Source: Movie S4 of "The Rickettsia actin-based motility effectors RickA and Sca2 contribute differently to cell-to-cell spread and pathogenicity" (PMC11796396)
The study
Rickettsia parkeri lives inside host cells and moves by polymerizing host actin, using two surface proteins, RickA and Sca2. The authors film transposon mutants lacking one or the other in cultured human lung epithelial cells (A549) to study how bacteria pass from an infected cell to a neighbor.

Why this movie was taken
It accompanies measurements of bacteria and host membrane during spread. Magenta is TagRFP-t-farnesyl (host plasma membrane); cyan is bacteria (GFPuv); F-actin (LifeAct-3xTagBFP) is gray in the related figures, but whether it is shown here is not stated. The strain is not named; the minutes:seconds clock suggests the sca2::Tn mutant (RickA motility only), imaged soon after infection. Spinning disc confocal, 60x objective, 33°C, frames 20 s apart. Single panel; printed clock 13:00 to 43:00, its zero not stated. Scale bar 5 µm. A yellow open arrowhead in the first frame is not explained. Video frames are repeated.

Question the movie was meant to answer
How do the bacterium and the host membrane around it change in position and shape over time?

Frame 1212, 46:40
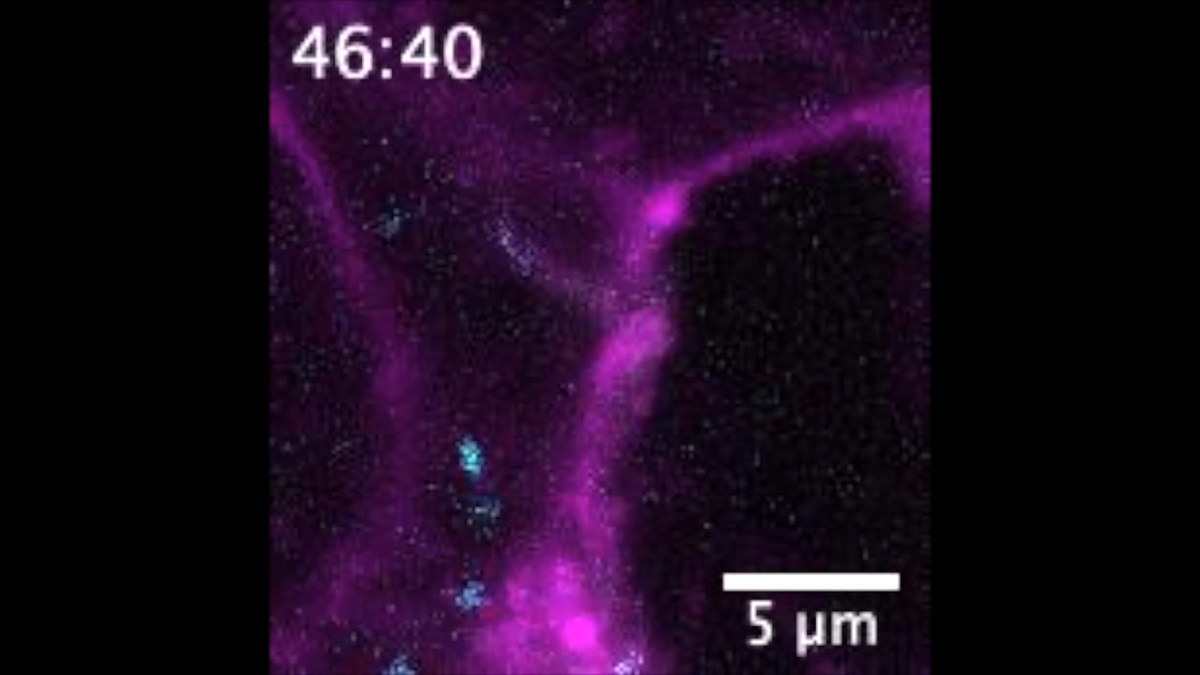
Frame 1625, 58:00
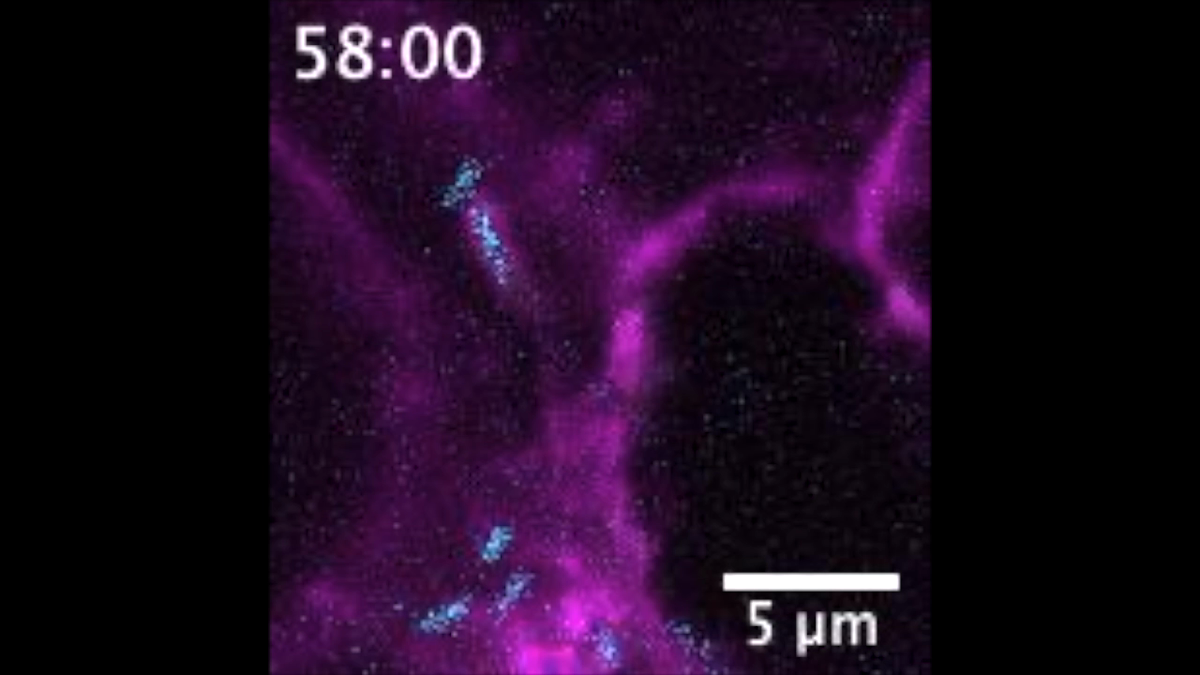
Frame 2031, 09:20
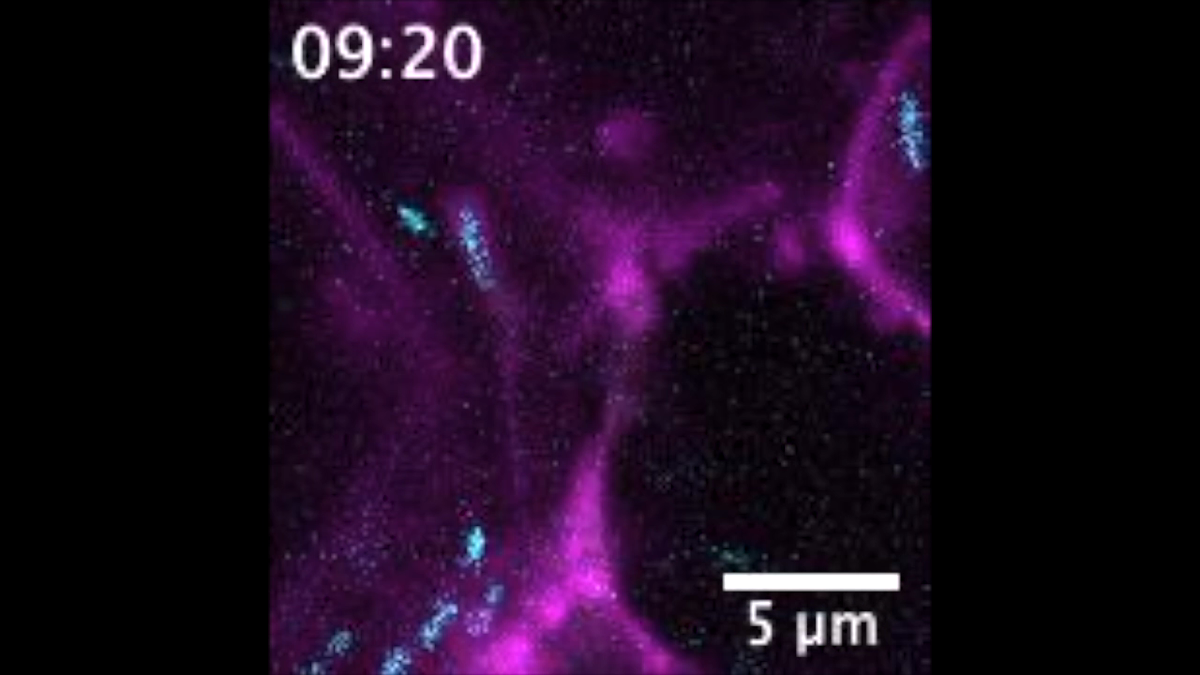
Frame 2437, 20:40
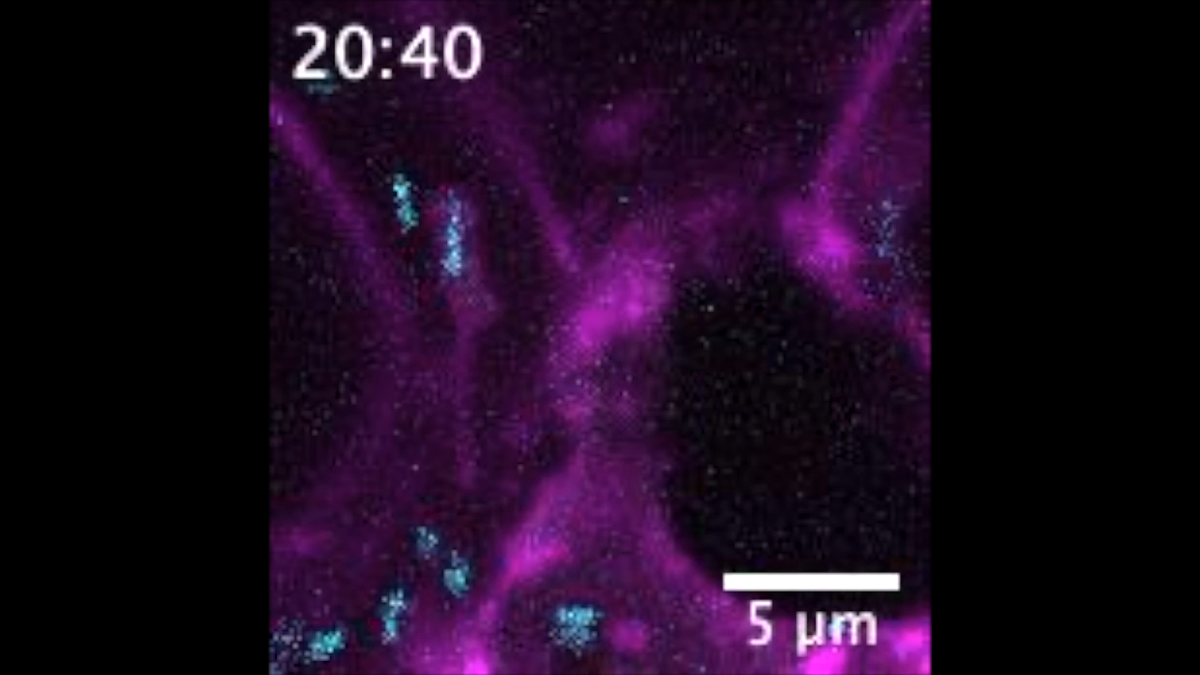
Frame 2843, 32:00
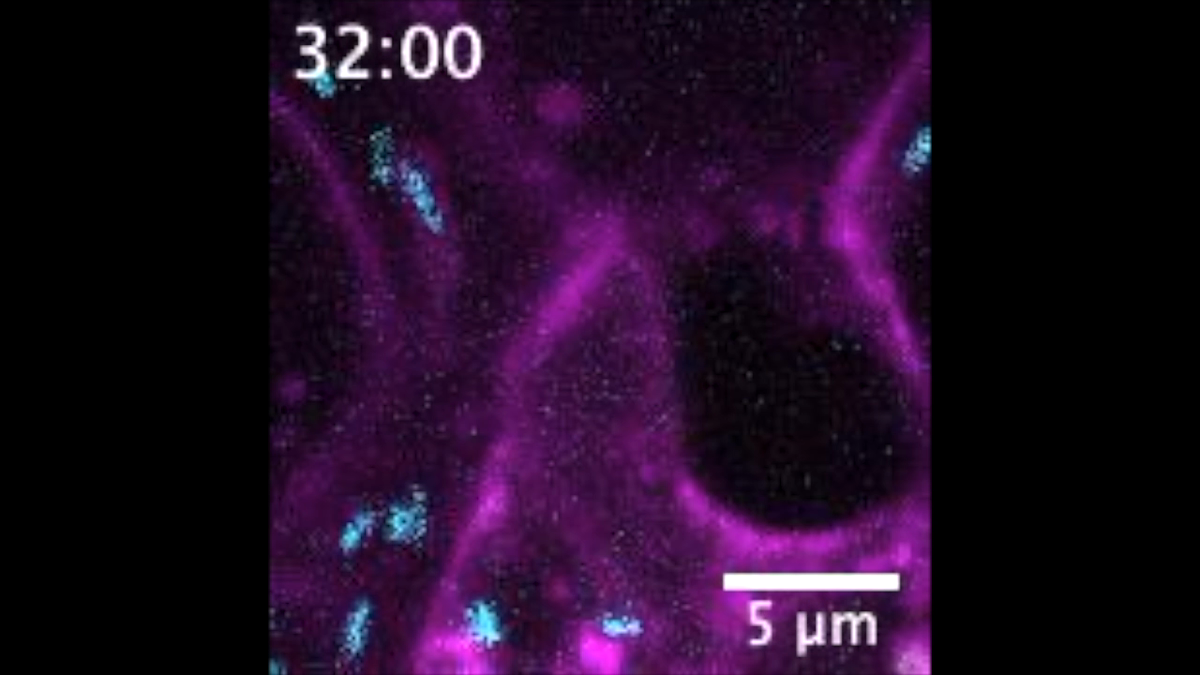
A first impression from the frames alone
The membrane link outlasts the actin tail, so severing looks like a separate late step. Frames: F-actin behind the rod is largely gone by about 58:00, yet a thin farnesyl thread 5-6 µm long still reaches the donor at 1:09:20 and about 1:13:00. A gap appears only later. The rod hardly moves meanwhile. Established: in published R. parkeri work the tail is lost before engulfment and protrusions are usually short; long thin protrusions are more typical of Listeria. Inference: here tail loss does not trigger release. The protrusion passes through an actin-filled column, then an actin-poor stalk, then a cut remnant. If this is the RickA-only strain, the long stalk could be specific to that motility mode.

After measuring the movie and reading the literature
Thin membrane tether outlasts most of actin tail
In one filmed event, a bacterium pushed into a neighbouring cell stayed joined to its old cell by a thin membrane thread while its thick actin tail dwindled, and the thread came apart only minutes after its actin signal had become too weak to detect.

This is one event. A Rickettsia parkeri cell with only RickA motility (sca2::Tn, F-actin in gray) pushes from one lung cell into its neighbour and stays in a membrane protrusion for almost an hour. The first reader saw a membrane thread outlive the actin tail and took severing to be a separate late step. The tests that would prove this, z-stacks, two membrane colours and many events, cannot be run here, and the one comparable success, Movie S1, does not show the thread.

The thread is real. Averaged on the rod, it runs from the rod's coat to the donor border, 4.7 µm long at 59:00 and 6.0 µm at 1:14:20, while the rod shifts about 0.8 µm.

The actin timing needs correcting. Against a farnesyl reference (green/red about 0.23), the measure finds the obvious early tail (excess 20.6 grey levels at 20:40) and gives about 3 at 58:20. But the protrusion also thins: per unit of membrane, actin is unchanged from 41 to about 59:40 (green/red near 0.5). Green/red then falls to 0.30 by 1:10:20, within the range of the later severed remnant. Raw green stays flat while red rises, so this last decline depends on the correction. A bulb forms at the donor end at about 1:12-1:14 and a lasting gap by about 1:15:40. Detectable actin is thus lost about 5 minutes before the gap on the thread, but only 1-2 minutes before it near the rod. Release well after bulk thinning is seen; that it is independent of actin loss is not. Mechanical pulling by the receding donor edge is also possible.

It appears in 1 of 2 filmed sca2::Tn successes. In Movie S1 the protrusion shortens into an actin-bright body; S2 fails to spread; the Sca2 protrusion in S3 is too short to tell. A RickA-specific stalk is undecided.

The paper plots length (Fig S1A) and one engulfment time near 54 min, which from about 19:00 would fall at about 1:13, near the gap; this match is inference. It says tails were maintained and, in what I read, describes no thread.

Shigella has a known tethered stage after actin collapse in the neck, later resolved with dynamin 2. What is left as new is one Rickettsia example in which the thread parts at the donor end and stays on the bacterium for about ten minutes. Verdict: a new case of a known kind, from one event, cause untested.

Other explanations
Against the tethered intermediate (shares of the remaining 35%):
1. Gap or tail loss is focus loss (about 15%). For: single plane, moving donor edge. Against: thread contrast rises, gap lasts.
2. The thread is a recipient tubule or fold, not the donor neck (about 10%). For: both cells carry farnesyl. Against: continuous with the rod's coat, reaches the donor.
3. Bleaching, colour bleed or calibration mimics actin loss (about 10%). For: raw green flat on the thread. Against: whole-image G/R about 0.27-0.30 throughout (from a check means), though bacteria add to green.
Within the tethered intermediate, cause of release, not separated by this movie: (a) loss of the last actin, supported by timing within about 1-5 min, no sharp step; (b) mechanical pulling by the receding, thinning donor edge at 1:09-1:17; (c) a scission machine as in Shigella, untested.
RickA-specific stalk: cannot tell, since S1 is the same strain and lacks it, and the one Sca2 protrusion is too short.

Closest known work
Nearest opened: PMC12165337 (passages), Shigella. Collapse of actin in the protrusion neck gives a vacuole-like protrusion held by a membranous tether, and tether resolution with dynamin 2 at the neck is a later step. Same: actin loss, tether, cut. Differs: Shigella in HT-29 cells; dynamin acts next to the bacterium, here the thread parts at the donor end and stays on the rod. It says Listeria does not form this stage. Left as new: one Rickettsia example with a long tether and a donor-end break.
PMC12421892 (passages), Listeria: protrusion resolves into a vacuole as the protrusion tail is lost; about 66 min to resolution. Similar duration; no actin-poor tether in the passages read.
Not opened: PMC3874788, Listeria actin disassembly (not in the open collection); wild-type R. parkeri spread, ref 16 (id from memory, unverified, unavailable), which the source paper describes as short protrusions after motility stops; PMC3728924, review, seen in search only.

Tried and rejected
R+G-B as an actin image: follows farnesyl too (border A/R 0.20-0.27) and is flat on the thread. Border G/R after about 1:19 (0.77, 1.80) rejected: probably other objects in the search window. Traces at 51:00-57:00 do not reach a thread and were not used for it. Rod tracking before 48:00 is unreliable, so early tails were placed by hand. SEs come from 3-9 frames and leave out path and calibration error.
Withdrawn from my first version: that actin reached baseline only at the moment of release. With the severed remnant as baseline it does so about 5 min earlier on the thread. Movie S1 was judged by eye, not measured.

